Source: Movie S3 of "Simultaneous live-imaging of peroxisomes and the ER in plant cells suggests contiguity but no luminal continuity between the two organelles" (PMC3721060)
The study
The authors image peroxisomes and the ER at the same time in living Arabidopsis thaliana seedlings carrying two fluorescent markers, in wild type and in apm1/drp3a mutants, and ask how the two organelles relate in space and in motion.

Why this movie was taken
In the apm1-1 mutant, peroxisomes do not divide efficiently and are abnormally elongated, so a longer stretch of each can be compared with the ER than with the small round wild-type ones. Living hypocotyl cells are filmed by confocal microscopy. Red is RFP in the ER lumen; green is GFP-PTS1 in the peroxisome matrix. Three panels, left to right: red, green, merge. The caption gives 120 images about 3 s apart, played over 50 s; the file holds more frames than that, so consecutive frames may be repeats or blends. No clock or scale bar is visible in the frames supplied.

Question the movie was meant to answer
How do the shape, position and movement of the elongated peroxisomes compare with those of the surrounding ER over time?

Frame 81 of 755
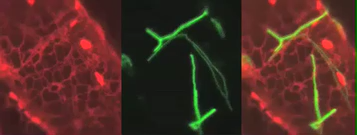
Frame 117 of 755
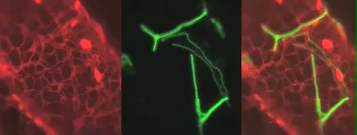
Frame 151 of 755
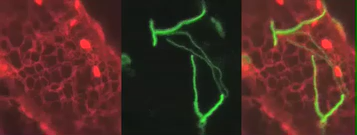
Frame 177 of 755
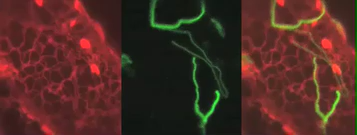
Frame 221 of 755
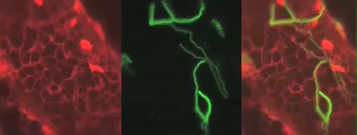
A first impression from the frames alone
Successive arms of the lower peroxisome repeatedly reach the same small area, as if a hidden track or docking site persists there. Seen: the first arm shoots out from the folded base and stops near the thin peroxisome's far end (81-117), and its tip lingers close by (130-194). That arm then swings away. A new, dimmer arm leaves the base along a roughly parallel line and ends near the same place (281-367), and a thicker arm reaches it again (496-518). The thin peroxisome's rounded turn stays close to this area for much of the movie. The notes treat each contact as a separate brief event. Inference: repeated arrival along similar lines suggests a lasting actin cable, ER junction or ER-plasma membrane anchor that both organelles use, so the pulls may not be at random points. The single field and small sample mean chance or confinement by the cell edge is possible.

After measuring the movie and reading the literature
Peroxisome arms reach one spot more than once
In one plant cell, two arms of a worm-shaped peroxisome stopped within about a micrometre of the same spot, and a path left there by a second peroxisome was later reused, which hints at, but does not show, a hidden lasting track or anchor.

The cause is untested: no actin or contact-site marker was imaged. What is seen is one spot in one cell, with two independent arm arrivals, one re-extension and one path reuse.

The lower elongated peroxisome sends a thick arm from its folded base at about frame 65; it stops about 27-30 px (5-5.5 µm) away at frames 107-119, then swings off. A dim tubule emerges from the same base at about frame 273 and ends within a few pixels of the first tip at frames 325-349. The reader's "third arm" is that same tubule, which shortens to 17.5 px, re-extends and is filled by thick material at frames 477-495. Stops lie within 3-5 px, about 0.6-0.9 µm; drift is at most 0.5 px. A randomly directed arm would do this 2.5-4% of the time, but the spot was chosen after viewing and the null ignores stiffness.

The thin peroxisome's tail withdrew as arm 1 arrived, and its bend then stayed there for hundreds of frames. Late on, the thick peroxisome turned at this bend, slid over it and settled near the line the thin tail had left more than 500 frames before: 87% of its pixels lie within 2 px of the old tail, against a median 41% for shifted and rotated copies, p=0.004. That null is also my choice.

Several measurements go against a single fixed track. Near the base, arms 1 and 2 lie 3-5 px apart; the reused line is offset 2-4 px over part of its length. In Movie 5 a tubule extends repeatedly along one line but to different end points, and none of four other movies shows a shared stop. A weak ER ridge lay along the arm line before arm 1 but later faded or shifted, and ER stability at the spot is ordinary; that control may include bleed-through, so an ER role is not excluded.

I favour a hidden guide (about 45%), perhaps crossing actin bundles, over contact with the thin peroxisome, an ER-plasma membrane anchor, or chance. The data do not separate these.

The paper reports extension and retraction in ER-lined channels and shows arm 1 and the start of arm 2 in Fig 4A; I found no report of the shared stop or reuse. Track-plus-anchor behaviour is shown with markers for stromules. This is one thinly sampled new case of a known kind.

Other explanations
1. Peroxisome-peroxisome contact: arms stop on meeting the thin peroxisome, and its bend is the landmark (~25%). For: it is at the spot at each arrival; its tail withdraws as arm 1 touches; later the thick tip follows its limbs, which contact alone could also explain. Against: the thick body later passes over it, so it is no simple block. The data do not separate this from a hidden track.
2. ER junction or ER-plasma membrane anchor (~15%). For: the bend is nearly still for hundreds of frames; the paper proposes ER tethering. Against: no exceptional ER feature at the spot, though a luminal marker would miss a small contact site.
3. Chance, stiffness, or a common arm length from a fixed base (~15%). For: two independent arrivals, events and spot chosen after viewing. Against: 2.5-4% for one arm under a simple uniform null that ignores stiffness and selection; peroxisomes reach 10-20 px beyond the spot, so no edge stops them there.
4. Drift, repeated frames or bleed-through as the cause of the green pattern: rejected.

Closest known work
Nearest, PMC3721060 (opened): same movie; extension/retraction in ER-lined channels and repeated movement along one strand. Left as new: 2 arms ending at one spot, and reuse there of another peroxisome's line, in one cell.
PMC5815851 (opened by passages): stromules extend along microtubules and pause at actin anchor points, shown with markers; different organelle and plant. Track plus anchor is thus a known kind of behaviour, and is shown better there.
PMC4740372 (opened by passages): peroxules extend, retract and change direction in step with ER tubules; no common end point in the passages read.
PMC4033215 (opened by passages): persistent ER tubules and cisternae, proposed plasma-membrane anchors; no peroxisome arms followed there.
PMC10726010 (opened by passages): ER contacts shape stromule behaviour.
PMC5100027 (not opened, abstract only): SYT1 and VAP27-1 ER-PM contact sites.
PMC3953408 (not opened, abstract only): actin bundles as tracks for mitochondria in root hairs.

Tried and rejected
Three independent arrivals: rejected, the third is arm 2 re-extending and thickening. Drift: rejected. Lasting bright ER strand under the arms: not found, positive control possibly bleed-affected. Blocking by the cell edge: rejected. Identical tracks for arms 1 and 2: not supported. Fixed end point in Movie 5: not found. Thin-tail row tracking and skeleton end points at the U-turn were noisy, used only where images agree. Threshold tips fail after f119, when the arm bends, and after f501. Not run: actin or contact-site imaging, latrunculin, other cells (not possible here); a null with arm stiffness.

